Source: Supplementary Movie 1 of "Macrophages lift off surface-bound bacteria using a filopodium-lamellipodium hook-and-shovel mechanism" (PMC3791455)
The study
The authors film living J774A.1 mouse macrophages on glass carrying attached E. coli, and ask how a macrophage deals mechanically with bacteria that are bound to a surface. The bacteria carry type 1 fimbriae, whose tip adhesin FimH binds mannose. The glass is coated with fibronectin, to which macrophages adhere, and the mannose-bearing glycoprotein RNaseB, to which the bacteria adhere.

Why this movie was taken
It is the high-time-resolution live record of one macrophage close to several bacteria, with no inhibitor mentioned. It is a single-panel, label-free DIC (transmitted light) movie in grey; no fluorescent marker is shown. The rods are E. coli and the large cell entering from the top is the macrophage. Frames are 3 s apart, with a printed clock running from 0 to 120 s; the sample was chemically fixed at 120 s for other microscopy. Scale bar 5 µm. The assay type suggests a static dish without flow, but this is not stated for this movie.

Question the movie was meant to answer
How do the macrophage's edge and its extensions behave around surface-bound bacteria, and does the position of each bacterium change over time?

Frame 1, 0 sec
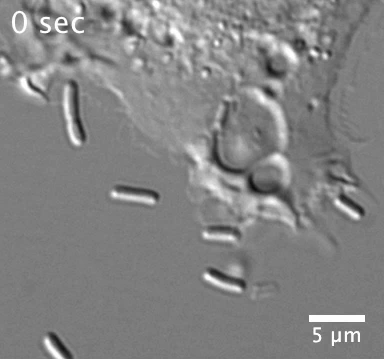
The macrophage is a phagocyte that must first peel its prey off a surface. Its thin, actin-driven lamella spreads on fibronectin, probably through integrins, while the E. coli are held to RNaseB by many FimH-mannose bonds. In other work FimH behaves as a catch bond, reinforced by mechanical stress (PMC4786642), so engulfment may require the cell to lift, lever or push a rod loose rather than simply wrap it. FimH can also bind mannosylated receptors on the macrophage, so the same adhesin could tie the bacterium to both sides. The movie tests whether the edge and its extensions shift each rod from its anchored position.

At the start the cell is already spread and active: a smooth, organelle-poor lamella lies ahead of the granular cell body, and folded ruffles crowd its advancing tip. The large, clear vacuoles behind those ruffles, the biggest about 7 µm across, are probably macropinosomes, fluid swallowed by closing ruffles. One rod lies right at the ruffling tip, another just beyond it beside blurred material that may be a raised extension, and others sit by the lateral edges. Rods farther out, including one well away from the cell, can serve as references for movement. A single frame cannot show whether any bacterium is already held.

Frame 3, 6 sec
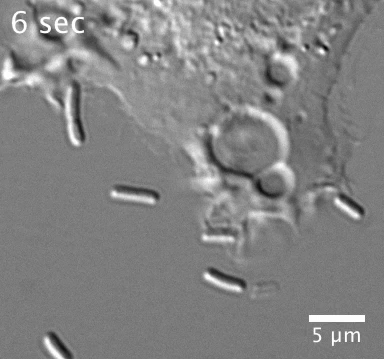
The macrophage is remodelling its actin-rich edge within seconds, while its prey stay almost fixed. At the tip the folds rearrange and a thin veil now reaches past the inner end of the nearest rod. That rod's outline is partly masked and its position barely changes, so membrane is probably lying over or beside it without having freed it. The blurred body beside the next rod has gone by 3 s without displacing it, which fits a raised extension that swung away or withdrew.

By the upper flank, ruffles come up against the near end of the long rod. That end may have shifted slightly (about 0.2 µm) while the far end stays put, perhaps the start of a pivot, but this needs confirming. The distant rods hold still, arguing against drift.

Behind the tip, the largest vacuole changes from irregular and jagged to nearly round. In other cells, young macropinosomes round up as they shed actin; fusion with a neighbour is also possible.

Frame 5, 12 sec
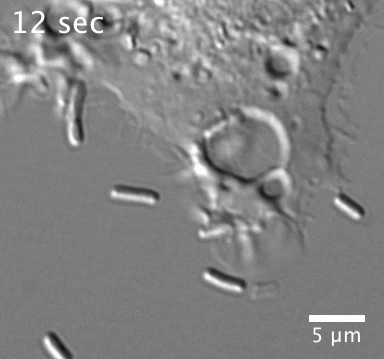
The macrophage now appears to be turning two of its bound rods. The long rod at the upper flank confirms the suspected pivot: its near end swings about 0.4-0.5 µm sideways over two successive steps while its far end barely moves, and membrane extends along its side. At nearly 6 µm, with a constriction midway, it is probably a dividing pair, so some flexing at the division site may add to the turn. Pushing by that protrusion is plausible, as is pulling through FimH or another adhesion. Surviving bonds near the far end probably serve as the hinge.

At the advancing tip, the nearest rod tilts progressively by some 10-15°, its inner end moving toward the cell body as ruffles gather over it. This fits lifting or drawing inward, though overlying folds distort its DIC outline.

The lateral rod stays fixed as the fold beside it disappears, so contact alone does not free a bacterium. Untouched rods also hold still.

The large vacuole flattens on one side by 12 s, so its earlier rounding was not steady maturation; surrounding cytoplasm may be deforming it.

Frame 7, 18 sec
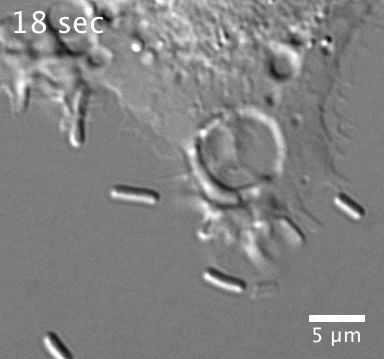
The macrophage keeps working on the same two rods while its vacuoles reorganise behind them. The long rod's near end swings roughly another 0.3-0.4 µm in the same direction and is increasingly masked by advancing ruffles, while its far end again stays nearly fixed. A persistent hinge implies that some FimH bonds still hold there, though the frames cannot separate pushing from pulling.

At the tip, ruffles hide most of the nearest rod by 18 s, leaving a bright spot near its outer end. It may be tipping upward, or simply be covered; detachment is not shown. The other rods stay put, even the lateral one faced by fine, filopodium-like extensions.

The small vacuole abutting the largest one persists to 15 s and is gone by 18 s, as the larger vacuole bulges toward the tip. Fusion of two macropinosomes is likely, but collapse or a shift out of focus remains possible. A straight bar about 2 µm long with a bright spot at one end keeps its shape in the large vacuole's inner wall while the rest deforms. It may be a bacterium swallowed before the movie began, or a stiff stretch of membrane. The restored rounding suggests the flattening at 12 s was temporary deformation.

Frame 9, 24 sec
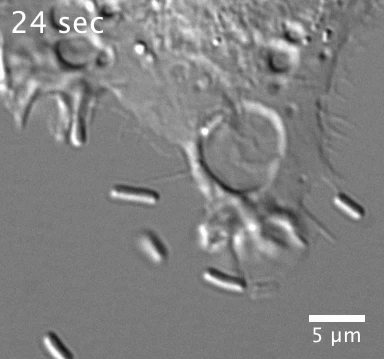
The macrophage is now probing more than pulling: thin extensions grow while every attached rod that can still be followed holds position. On the lateral flank, one filament lengthens by nearly 2 µm in 6 s (about 0.3 µm/s), plausible for filopodial actin assembly. Another passes close to the lateral rod, and a thin strand reaches the rod beyond the tip by 24 s. Neither rod moves, so contact, if made, has not yet overcome the FimH anchorage.

The long rod's pivot stalls. Membrane now flanks it and spreads into neighbouring spikes, so surviving bonds may be bearing the load. The nearest tip rod is lost beneath rearranging folds, its fate unresolved.

A blurred bacterium appears at 21 s, and probably the same one lies about 9 µm nearer the cell at 24 s. That exceeds typical diffusion, suggesting swimming or a local current; it was not released by this macrophage.

The crescent-shaped compartment beside the large vacuole disappears as the vacuole rounds, but without clear enlargement: fold collapse is as likely as fusion.

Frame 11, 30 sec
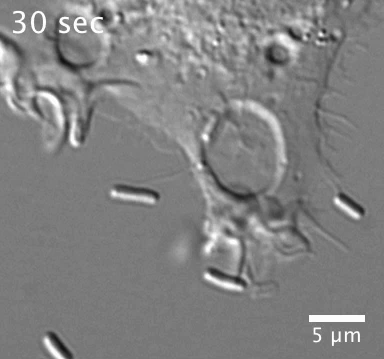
The macrophage is turning a thin probe into a broader hold on the rod beyond its tip. The strand that had reached that rod's outer end, the one farther from the cell body, straightens and darkens by 27 s. By 30 s a curved, veil-like fold spans from the tip to the rod, with a second strand beside it. This suggests actin-driven membrane spreading along an initial contact, yet the rod does not shift, so FimH bonds are still resisting any load.

At the upper flank, the long rod's far end remains fixed while membrane draws out along its side and a new ridge runs from its base into the lamella. The ridge may be a tension line or simply a fold; no further pivot can be resolved. The lateral filament grows another 1.5 µm or so, about 0.25-0.3 µm/s.

Above that flank, two adjoining vacuoles and a small neighbour give way to one rounder compartment about 4 µm across, so fusion is likely. The blurred bacterium leaves focus at 27 s; a faint blur nearby at 30 s may be the same cell, still unattached.

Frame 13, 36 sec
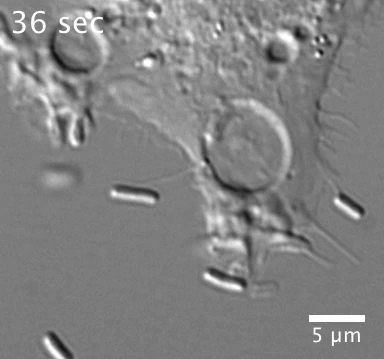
The macrophage reworks its grip around the anchored rods without shifting one detectably. Beyond the tip, the curved veil collapses into a flat fold set back from the rod, while the strands gather into a straighter one still meeting the rod's outer end. A taut tether is possible, but its tension is unknown; the broader hold was short-lived, and the rod's position and angle stay the same.

At the upper flank, the arched ruffle beside the long rod crumples into narrow folds, leaving the rod's far end fixed. The ridge behind it fades without any recoil of the rod, so it was more likely a fold than a sustained tension line.

On the opposite side of the tip, ruffle edges draw out into spikes and the tracked filament lengthens another 1.5 µm or so, still about 0.25 µm/s. The flank vacuole widens to roughly 5 µm, perhaps by further fusion or flattening. The blurred bacterium near the upper flank may be the earlier one, swimming or drifting.

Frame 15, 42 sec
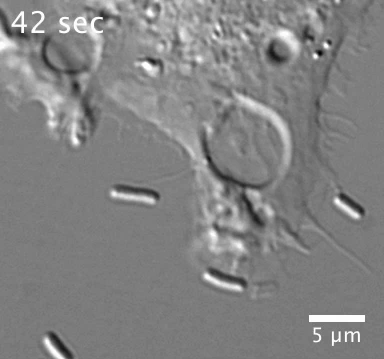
The macrophage is pulling back its folds beyond the tip while laying new membrane over the long rod. At the upper flank, a ruffle withdraws by 3 s and exposes the rod's outer half. By 6 s membrane breaks up that outline again, yet the far end stays put. Cover therefore comes and goes faster than FimH anchorage fails, and engulfment is not shown.

Beyond the tip, the dark strand meeting the next rod's outer end blurs, then fades as folds pull back. The rod neither follows nor recoils, weakening the taut-tether idea; the strand may also have left focus. A dark bar appearing among the folds has shading opposite to the rods, so it is probably a cleft, not the hidden bacterium.

Neighbouring extensions behave independently: the tracked filament grows another 1.5 µm at about 0.25 µm/s, while the spike beside it shortens by about 2 µm. Actin assembly is probably set locally.

The flank vacuole shifts outward about 0.7 µm, and the blurred bacterium is gone by 3 s.

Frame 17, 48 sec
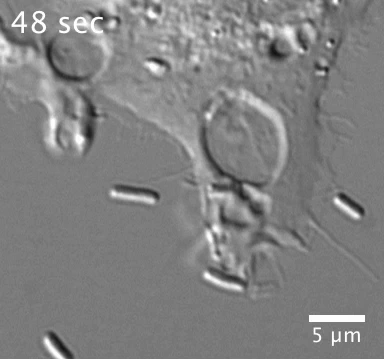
The macrophage switches from withdrawing to re-extending at both contact sites, within seconds and again without visibly peeling a rod off the glass. At the upper flank, a prong beside the long rod advances about 2 µm, mostly in the first 3 s, and by 48 s the ruffle forms a two-pronged lobe reaching past the bright mark near the rod's outer end. That mark shifts sideways by perhaps 0.3 µm, but moving membrane distorts it, so renewed pivoting is unproven. The lobe could be the start of a phagocytic cup, although ruffling alone would look similar.

At the tip, a straight body about 2.5 µm long comes into view at 45-48 s just beneath the large vacuole, dark and bright along the same sides as the attached rods. It may be the hidden tip rod, about 4 µm inward of where it was bound; if so, its FimH bonds gave way while ruffles covered it.

Folds return to the next rod's near side, and fresh strands, with a faint veil between them, run from the neighbouring spike to its outer end. Fast actin assembly probably drives this re-probing; that rod stays put. The tracked filament slows to roughly 0.2 µm/s. The flank vacuole moves about 0.8 µm toward the tip, so surrounding cytoplasm probably pushes it about.

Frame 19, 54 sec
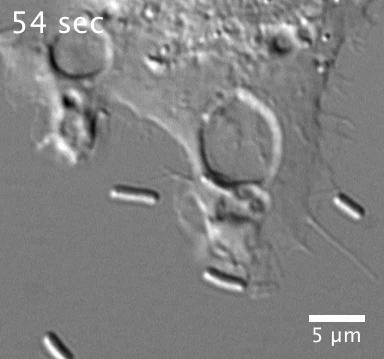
The macrophage brings a probable bacterium up against its largest vacuole while joining its prongs into a continuous front around the long rod. The straight body beneath the vacuole swings by about 20° by 51 s, still separated from the wall, and by 54 s lies against it after turning some 35° in all. It turns without bending, as a rod would; a stiff fold is less likely. Whether it is inside the vacuole or only pressed on its membrane cannot be seen.

At the upper flank a bright rim links the prongs by 51 s, then slants past the rod's outer end and sprouts a side spike by 54 s. This looks more cup-like, but a folding ruffle would do the same and the rod's ends are now hidden. The bright mark followed earlier vanishes within 3 s, so it may have been membrane and its shift is not evidence of pivoting.

At the tip, the broad ruffle on one side collapses to a faint spike, while on the other a blurred veil sharpens into a curved fold about 4 µm long, probably a raised ruffle settling toward the glass. Small rings among the folds could be new macropinosomes or curled membrane. The tracked filament has stopped growing, so tip assembly now probably balances rearward flow. Neither lateral rod moves; nor does the one beyond the tip.

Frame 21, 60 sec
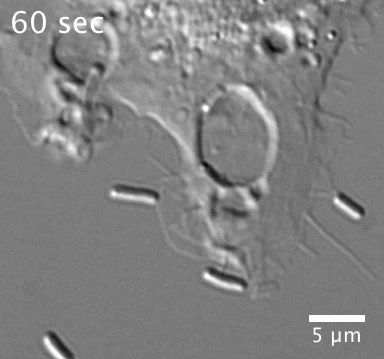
The macrophage may finally have shifted a bacterium at the upper flank. By 57 s a narrow, rounded-ended, rod-shaped body at least 3 µm long appears among the ruffles, its inner end overlapping the flank vacuole, whose round border has straightened beside it; it persists at 60 s. This could be the long rod, or half of it, drawn inward or tipped upward after its remaining FimH bonds yielded. But the rod was hidden at 54 s, so the shift itself was not seen, and a tubular membrane fold could look alike. Meanwhile the cup-like front crumples into small folds, so it did not simply close around the rod.

The straight body at the large vacuole stays flush with its wall as a thick, straight stretch of border, turning only slightly.

Beside the tip, the curved fold spreads into a thin, flat veil, its rim advancing 1-2 µm until it meets the lateral rod's near end by 60 s. Actin-driven lamellar spreading fits this pace. That rod and the one beyond the tip stay fixed.

The small rings have gone, so they were either short-lived folds or vesicles that fused or left focus.

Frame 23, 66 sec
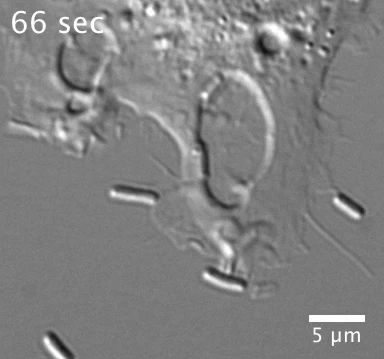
The macrophage now gives its clearest evidence of vacuole fusion. Between the largest vacuole and the ruffles, an angular pocket rounds into a closed compartment about 3 µm across by 63 s. By 66 s the partition is gone, leaving one outline about 12 µm long, pinched where the two met. This fits a ruffle-derived macropinosome merging with the older vacuole; the pinch is probably the remnant of their junction. No rod is recognisable inside the pocket, so it probably carried mainly fluid. The probable bacterium was already lying in the older vacuole's wall: it ends at the junction at 63 s and swings about 35° in 6 s, staying straight, as the merged vacuole elongates. The changing wall shape probably turns it.

At the flank, the suspected rod persists at 63 s, but by 66 s its rounded end is lost and a straight bright bar about 3 µm long edges the vacuole in its place. A membrane fold now seems at least as likely as a displaced bacterium.

Fresh strands meet the near side of the rod beyond the tip, and the veil still touches the lateral rod while its rim crumples. Neither rod moves. The tracked filament shortens slightly at most.

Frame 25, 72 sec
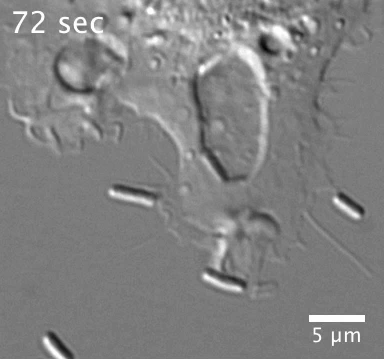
The macrophage is carrying its fused vacuole inward. The whole compartment moves about 2.5 µm toward the cell body in 6 s, roughly 0.4 µm/s, with little change in length, so this is transport or squeezing by cytoplasm rather than collapse. The junctional pinch disappears as the membranes become one, supporting fusion.

The straight, stiff-looking body in the vacuole wall, roughly 3 µm long, reverses its swing, turning back by some 20-25°, and by 72 s it carries paired dark and bright edges like the rods. It keeps its form through two turns in opposite directions, which a stretched wall facet would hardly do, so it is probably the missing tip rod, inside the vacuole or pressed against its membrane.

The veil's rim retracts and crumples beside the lateral rod, whose near end may tilt by about 3°; reference rods hold still, but overlying membrane could mimic this. Strands to the rod beyond the tip gather into a thicker band without clearly moving it.

At the flank, a small compartment disappears as its neighbour rounds, so fusion is possible; no rod is identifiable.

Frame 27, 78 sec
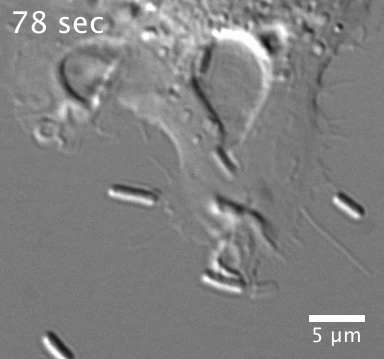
The macrophage has very probably freed a bacterium and moved it inward. The stiff body in the vacuole wall swings by another 10-15° at 75 s, then turns back. By 78 s the vacuole's tapering end has withdrawn about 3 µm, leaving the body as a separate rod about 2.7 µm long with its own bright and dark edges. This makes the stretched-facet reading unlikely. It is probably the missing tip rod, its FimH anchorage broken. A tight membrane sleeve may hold it, but DIC cannot prove it is enclosed.

The straight bar that has sat at the vacuole's inner end since the opening frames, 2.5-3 µm long, turns some 35-40°, changes from bright to dark as it does so, and comes to lie inside the older border. It may be a bacterium ingested before the movie; a wall fold remains possible.

Beyond the tip, membrane curls into a loop and lies along the next rod's near side, and the rod is nudged about 0.2 µm away from the cell, its inner end most. The advancing folds probably push it against its bonds. The lateral rod's suspected tilt does not progress. The flank vacuole flattens along a straight, beaded edge, without revealing the long rod.

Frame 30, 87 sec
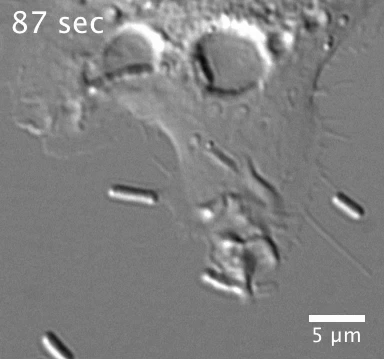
The macrophage is rounding up its large vacuole and leaving the suspected tip rod behind. The vacuole's tapered end withdraws about 4 µm, fastest at first, leaving a nearly round compartment about 6 µm across; membrane tension and cytoplasmic pressure could drive this. The rod turns about 15° but stays put, so it is separate from the main vacuole. Its contrast weakens, as expected if cytoplasm or tight membrane now surrounds it. Small vesicles at its inner end may be remnants of the vacuole's neck.

The straight bar within the vacuole rotates another 30° or so while staying rigid and finally flattens the vacuole wall, strengthening the case for an ingested bacterium.

At the flank, a rounder compartment appears inward by 84 s and enlarges as the outer remnant collapses, suggesting transfer of fluid or reshaping. A straight segment about 3 µm long in its border could be the missing long rod.

Beyond the tip, folds form pocket-like lobes against the next rod. Its inner end is pushed a little farther out by 84 s, about 0.3 µm in all, then starts to return by 87 s, so its bonds yield elastically rather than break. Both lateral rods remain anchored.

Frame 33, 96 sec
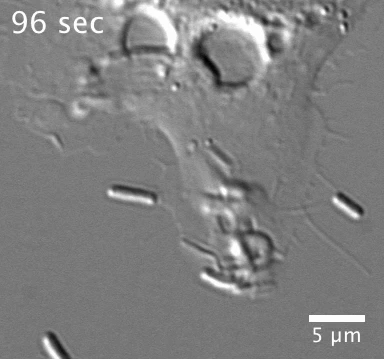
The macrophage draws its flank vacuole inward, and the straight body in its wall travels with it. The outer edge withdraws while the compartment moves about 2 µm toward the cell body, becoming D-shaped, and the segment along its flat base stays straight while turning some 10-15°. That rigidity strengthens the case that this is the missing long rod, freed from its FimH bonds and carried inward, though a taut wall facet is still possible. The straight bar in the large vacuole likewise keeps flattening its wall as it rotates another 10° or so.

The suspected tip rod stays in place. A dark fold lines up with its outer end at 90 s, then sweeps away toward the tip without dragging it, consistent with the rod lying beneath or within the lamella.

At the tip, the pocket-like lobe rounds into a ring about 3 µm across, perhaps a macropinosome closing. A kinked strand appears and runs to the next rod's near side, and a fine filament extends toward the lateral rod by 93 s. The next rod settles back by roughly 0.2 µm from its earlier nudge, as expected if some bonds still hold it; the lateral rod does not clearly shift.

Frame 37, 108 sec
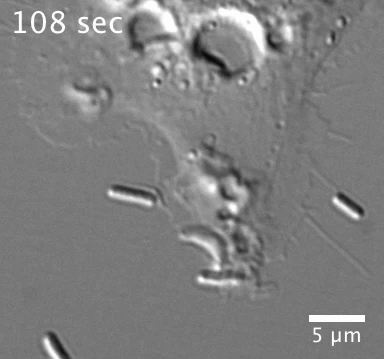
The macrophage appears to be levering the rod beyond its tip out of position, a far larger movement than the earlier nudge. From about 99 s the rod turns by some 15°, step by step to 108 s. Its outer end moves roughly 0.8 µm toward the cell while its inner end moves about 0.4 µm the other way, so the turning point lies within the rod, close to where a fold meets it. Bonds or the fold itself may hold it there; the anchored inner end has given way. Moving folds distort the outline, but the turn is progressive and the reference rods stay still.

Meanwhile the kinked strand broadens into a thick, arched fold meeting the rod's near side. Actin-driven spreading could push there, while attached membrane could pull the outer end, so the force's direction is unresolved.

The ring at the tip collapses into small folds, weakening the macropinosome interpretation. An inward pocket elongates and crumples too, and ruffles obscure the suspected tip rod by 108 s. Beside the tip, membrane caps the lateral rod's near end without moving it. The flank vacuole shrinks inward with its flat base intact, as small vesicles appear beneath it.

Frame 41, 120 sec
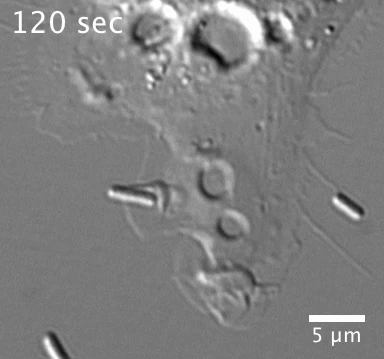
The macrophage spreads over the rod it had begun to turn. A thin veil emerges beside the rod, already about 2 µm beyond it by 111 s and over 3 µm by 114 s, then slows to reach about 4 µm by 120 s, a pace that fits actin-driven lamellar extension. The rod's outline breaks up beneath it from the outer end inward, leaving a bright spot near the inner end. The rod may be covered, tipped upward or being enclosed; its release is not shown.

Behind this front, crumpled ruffles resolve into two smooth, round compartments, each nearly 3 µm across. They are probably macropinosomes that sealed and rounded, with no rod visible inside. The clearing folds do not reveal the suspected tip rod either, only a short dark streak with vesicles, so its capture remains unproven.

Membrane extends from the lateral rod's near end along its side, perhaps starting a cup, yet that rod stays anchored, as do the reference rods. The flank vacuole rounds by 120 s and loses its straight base, weakening my claim that this segment was the missing long rod.

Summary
The macrophage reaches surface-bound E. coli with actin-rich ruffles, veils and filopodium-like strands, while FimH-mannose bonds probably hold the rods to the glass. By 6-18 s the long rod at the upper flank, probably a dividing pair, pivots about a hinge near its far end and the nearest tip rod tilts; ruffles then hide both, though the long rod's outer half reappears, unmoved, to about 42 s. From 21 to 96 s strands and folds repeatedly meet the rod beyond the tip. It is nudged about 0.3 µm away from the cell at 75-84 s, settles back, then turns about 15° from 99 to 108 s. A veil covers it by 120 s.

Meanwhile large vacuoles, probably macropinosomes, reshape and fuse, most clearly at 63-66 s, and move toward the cell body. A rod-like body, probably the missing tip rod, appears beneath the largest vacuole by 48 s, joins its wall by 54 s, swings one way and then back as that vacuole fuses and moves, and is left behind it as a separate rod by 78 s. Contrast loss and later ruffles leave its enclosure unproven. By 120 s membrane flanks one lateral rod, whose tilt is at most a few degrees, while another rod, met only by thin filaments, and the distant reference rod stay essentially fixed.

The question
The movie answers partly. Edge behaviour is clear: ruffles and veils advance, collapse and re-form within 3-6 s, while filaments grow or persist beside rods (24, 54, 120 s). Bacteria do not all behave alike. Turning under ruffles is clear for the long rod (6-18 s) and fairly clear for the rod beyond the tip (99-108 s), whose two ends move in opposite directions; the tip rod's tilt is less certain. Thin contacts alone moved nothing detectably, and untouched rods stayed fixed to within about 0.2 µm, arguing against drift. Inward transport is probable for the tip rod: the rod-like body can be followed from 48 to 105 s, but folds hid the step from 18 to 45 s. DIC cannot show whether membrane pushes, pulls or wedges beneath, and complete engulfment is not demonstrated.

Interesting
1. Bound rods turn in place before any release, one about its end and one about a point within its length, and the latter first yields and returns by about 0.3 µm. Uneven FimH bonds could let a cell load and break a few at a time, easing detachment. I am fairly sure of the turning and unsure of the mechanism. Test by tracking labelled rods with traction or optical-trap measurements while varying RNaseB density or adding soluble mannoside.

2. Stiff, straight bodies about 2-3 µm long lie at the walls of large inward-moving vacuoles. One is there from the first frames, so it predates the movie, and still flattens the wall at 120 s; another joins the wall at 48-54 s and is left behind by 78 s. Bacteria might enter through roomy, macropinosome-like compartments. Confidence is moderate for these two and low for the flank vacuole, whose straight base disappeared. Test with GFP-E. coli, fluid-phase dextran, a membrane marker and outside-only antibody staining, or electron microscopy of this fixed cell.

3. One filament grows at about 0.25 µm/s, stops by 54 s and persists to 120 s while neighbouring ruffles collapse. Filopodium-like probes and ruffles may use separately controlled actin. I am confident of the growth and persistence, not the cause. Test with LifeAct imaging plus formin or Arp2/3 inhibition.

